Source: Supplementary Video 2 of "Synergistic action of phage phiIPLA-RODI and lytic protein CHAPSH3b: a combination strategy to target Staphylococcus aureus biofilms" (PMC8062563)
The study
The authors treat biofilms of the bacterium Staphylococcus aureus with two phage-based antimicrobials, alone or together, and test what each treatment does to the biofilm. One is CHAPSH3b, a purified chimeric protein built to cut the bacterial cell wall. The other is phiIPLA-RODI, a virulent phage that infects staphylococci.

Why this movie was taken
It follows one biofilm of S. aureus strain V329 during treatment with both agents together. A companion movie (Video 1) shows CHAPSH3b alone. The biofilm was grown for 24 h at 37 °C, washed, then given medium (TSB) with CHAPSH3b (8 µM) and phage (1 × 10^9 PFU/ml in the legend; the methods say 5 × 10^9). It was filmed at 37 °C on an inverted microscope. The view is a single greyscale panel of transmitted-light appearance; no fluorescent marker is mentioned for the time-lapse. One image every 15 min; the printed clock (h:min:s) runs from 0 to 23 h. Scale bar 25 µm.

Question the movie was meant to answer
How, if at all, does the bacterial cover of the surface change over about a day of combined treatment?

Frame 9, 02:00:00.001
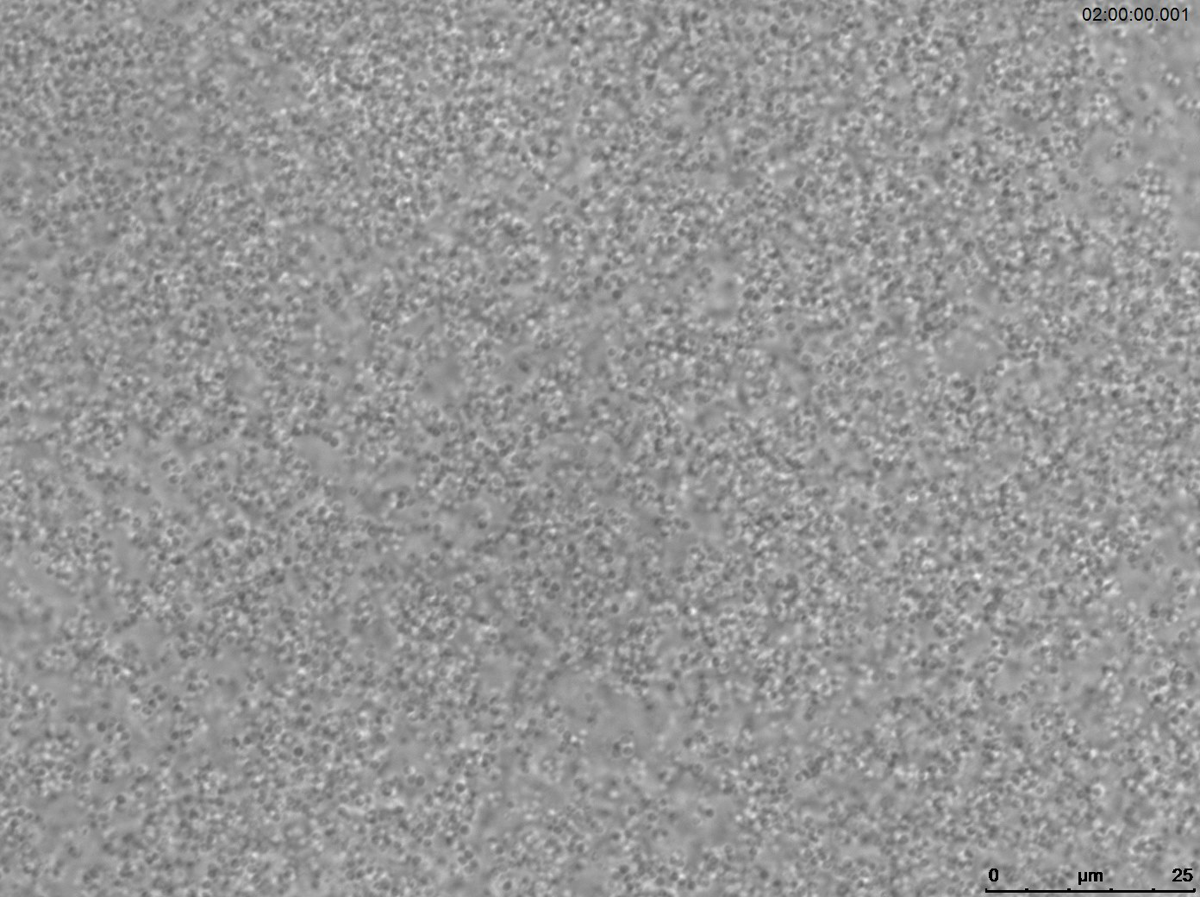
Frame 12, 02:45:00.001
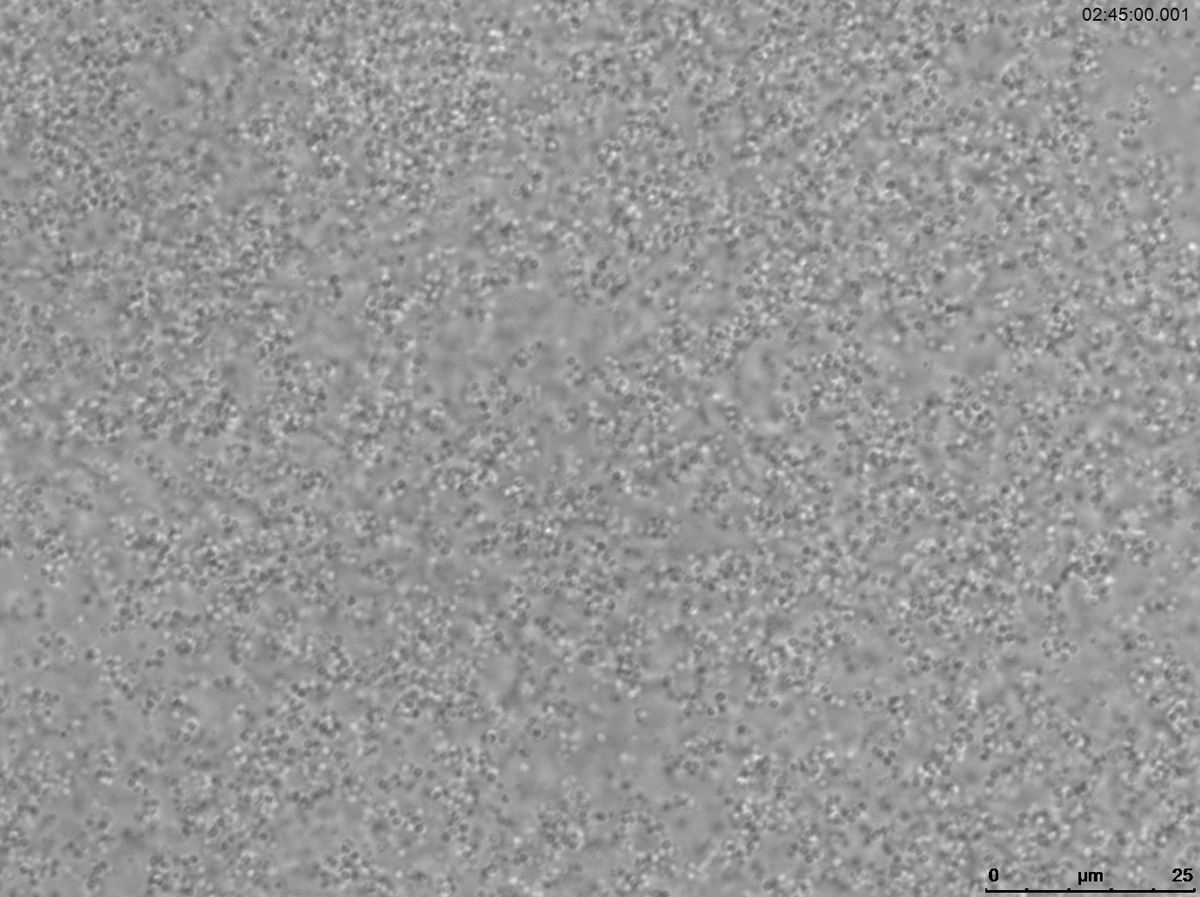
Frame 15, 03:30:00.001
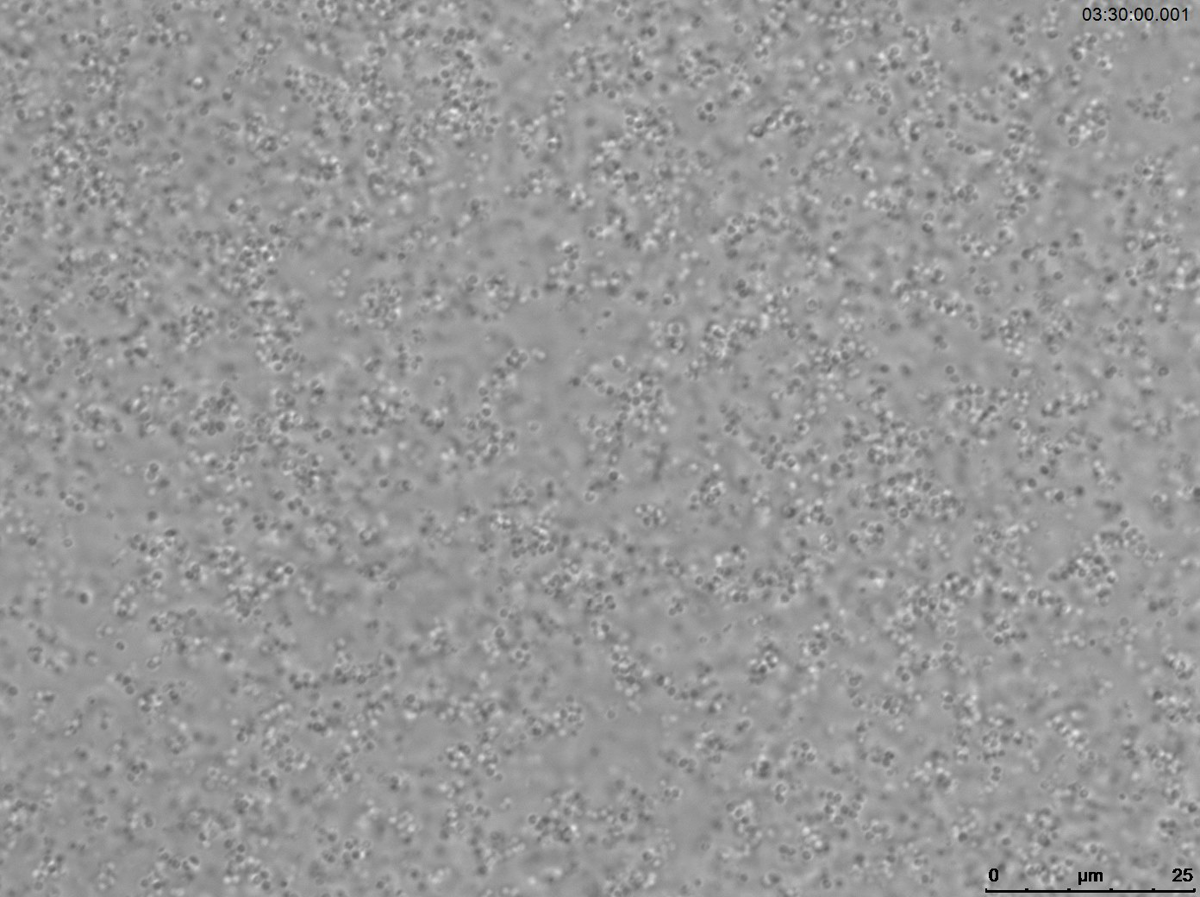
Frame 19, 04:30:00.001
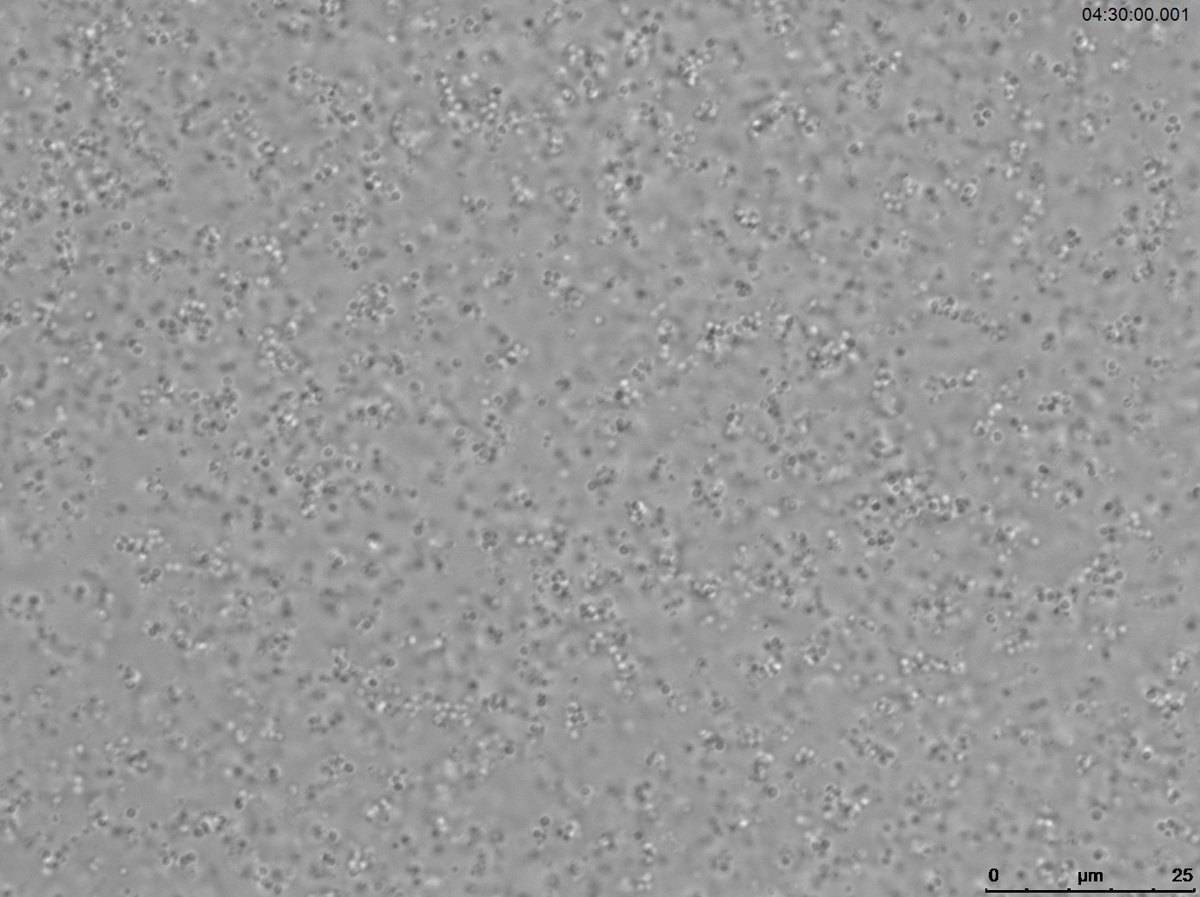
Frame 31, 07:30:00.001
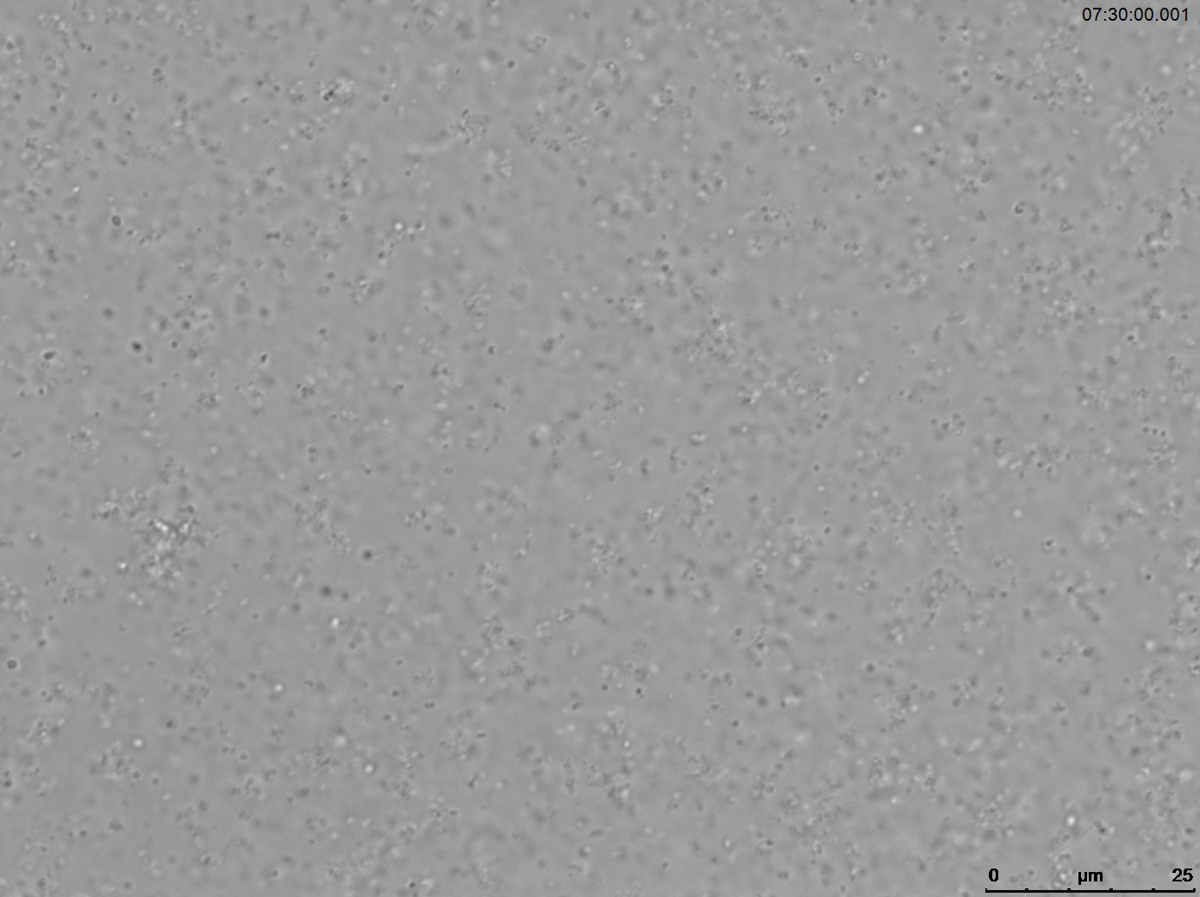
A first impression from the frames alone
The last cocci fade where they sit in a late wave between about 5 h 15 and 6 h 30. Seen: at 4 h 30 and 5 h 15 many survivors are dark, round and sharply outlined. By 6 h 30 most are gone or replaced by small, pale, irregular specks, and one cluster left of centre holds its place until about 6 h before fading. Established: a cell that loses its dense cytoplasm refracts light weakly, so a ghost looks pale. Inference: this may be lysis of a sub-population that outlasted the first killing. According to the notes the enzyme-alone biofilm is sparsest at about 5 h 15 and then refills, so this is when the two treatments part. Survivors that resume metabolism could become able to support phage replication and lyse. Delayed enzyme lysis, or a focus drift over the same hours, are alternatives.

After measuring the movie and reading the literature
Surviving bacteria vanish in a late second wave
In one film of a bacterial biofilm given a wall-cutting enzyme plus a virus, the dark round cells still present after five hours disappear about three times faster until seven hours, often leaving pale fragments, while in the single enzyme-only film the cover is already increasing again; that the virus is the cause is not tested.

What cannot be tested comes first: there is one movie per treatment and none with inactivated phage, phage alone or a dye, so cause stays inference.

Dark, round cocci do disappear in a distinct late wave in the combination movie. Their number falls slowly from 3h45 to 5h15 (-0.36 per hour) and then about three times faster to 7h00 (-1.14 per hour), at four of four thresholds and in 39 of 48 tiles. Counts go from 442 at 5h15 to 54 at 7h15.

This is loss of individual cells, not a general fading of the image. At 7h15, 8 of 54 remaining cocci are still strongly dark; random removal of cells predicts 7.8, while dimming or blurring the 5h15 frame to the same count predicts none. One measurement went the other way: rescaling the threshold by each frame's darkest cells removes the acceleration. That correction is too strong, because removing cells at random also lowers the darkest-twenty average by nearly the amount seen.

Of isolated cocci lost between 5h15 and 6h45, 153 of 297 leave a pale textured remnant (matched empty sites 14%); the other 144 do not. Sampled losses show sharp cocci becoming small specks, and others leaving or shifting. The cluster the first reader described stays put to 6h00, pales at 6h15 and is nearly gone at 6h30. Late in the wave the pattern itself rearranges. 'Fade where they sit' thus fits about half.

The enzyme-only movie reaches its minimum at 5h15 and then refills at +0.8 per hour, just as the combination steepens. That timing is the main argument for phage, with high phage-to-cell ratios on plates and latent periods under an hour in related phages. Against it, remnants also form with enzyme alone (104 of 305), that field was already thinner, and plate counts with the combination do not fall from 5 to 7 h in V329 or in strain 15981. I put phage as main cause at one half, and resumed metabolism as trigger at one quarter.

The paper describes similar behaviour to 5 h, then slowed proliferation; its Figure 4 shows the emptier 7 h panel and its Discussion the lysin-then-phage model. The accelerated second loss is not described there. The remaining interest is the mismatch between dense cells at 5 h and plates already at the floor, which could mean doomed cells that lyse later, or simply different clocks. Enzyme with inactivated phage, autofocus and a permeability dye would decide.

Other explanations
1) Delayed enzyme lysis (seen: residue with enzyme alone, 104 of 305; untested: enzyme activity after 5 h). Against: rate triples when Movie 1 has turned. 0.25 as main cause.
2) Detachment or movement (seen: 144 of 297 isolated losses leave no residue above threshold; mobile late pattern). Up to about half of losses; 0.17 as main cause.
3) Focus or contrast loss (tested): uniform scaling or blur matched to the count leaves 3 and 3 objects above LoG 28 at f27 against 15 seen, and 0 and 0 at f30 against 8 seen; thinning predicts 17.7 and 7.8. Against me: rescaling the threshold by each frame's top-20 mean removes the break (-0.48 then -0.43/h); but thinning alone lowers a top-20 mean (predicted 27.9 at f30, seen 27.0), so that correction over-corrects. 0.04.
4) Autolysis after wall damage: untested, 0.04.

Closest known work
Nearest: PMC8062563 (source, opened): same movie, Fig. 4 panels and lysin-then-phage model. Left as new: the timed, quantified acceleration of dense-cell loss at 5h15-7h and its mismatch with flat plate counts.
PMC10761892 (passages opened): phages wait in dormant P. aeruginosa until it resuscitates, then kill; other organism, no lysin, not this biofilm.
PMC5244418 (passages opened): same phage, stringent response in S. aureus biofilm may slow phage; no lysin.
PMC10865782 (passages opened): phage-lysed E. coli become less refractile ghosts.
PMC10383478 (passages opened): 30-50 min latent period.
PMC11934314 (passages opened): CHAPSH3b plus another phage, S. epidermidis, viable counts.
PMC6172340, PMC11335607 (keyword passages only): same phage in biofilms; nothing on delayed lysis in those passages.

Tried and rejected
Contrast-rescaled counts: break disappears; rejected as over-correction only after the thinning test. Residue as a phage signature: rejected, also in Movie 1 and before the wave. Earlier residue figures against an unmatched 0.25 chance level replaced by matched controls; at f22 alone only 0.34 of 44. 'Every part of the field': narrowed to 39 of 48 tiles. Absolute comparison of counts or retention between movies: Movie 1 differs in sharpness, shading and motion; its retention is 0.25-0.41 before f23, so a high loss rate is not unique to the wave. Step-like drop at loss (20.6 to 9.6): threshold-conditioned, not used. Fine/medium contrast ratio: noise-sensitive, superseded by a check. Rise after f31: not analysed.

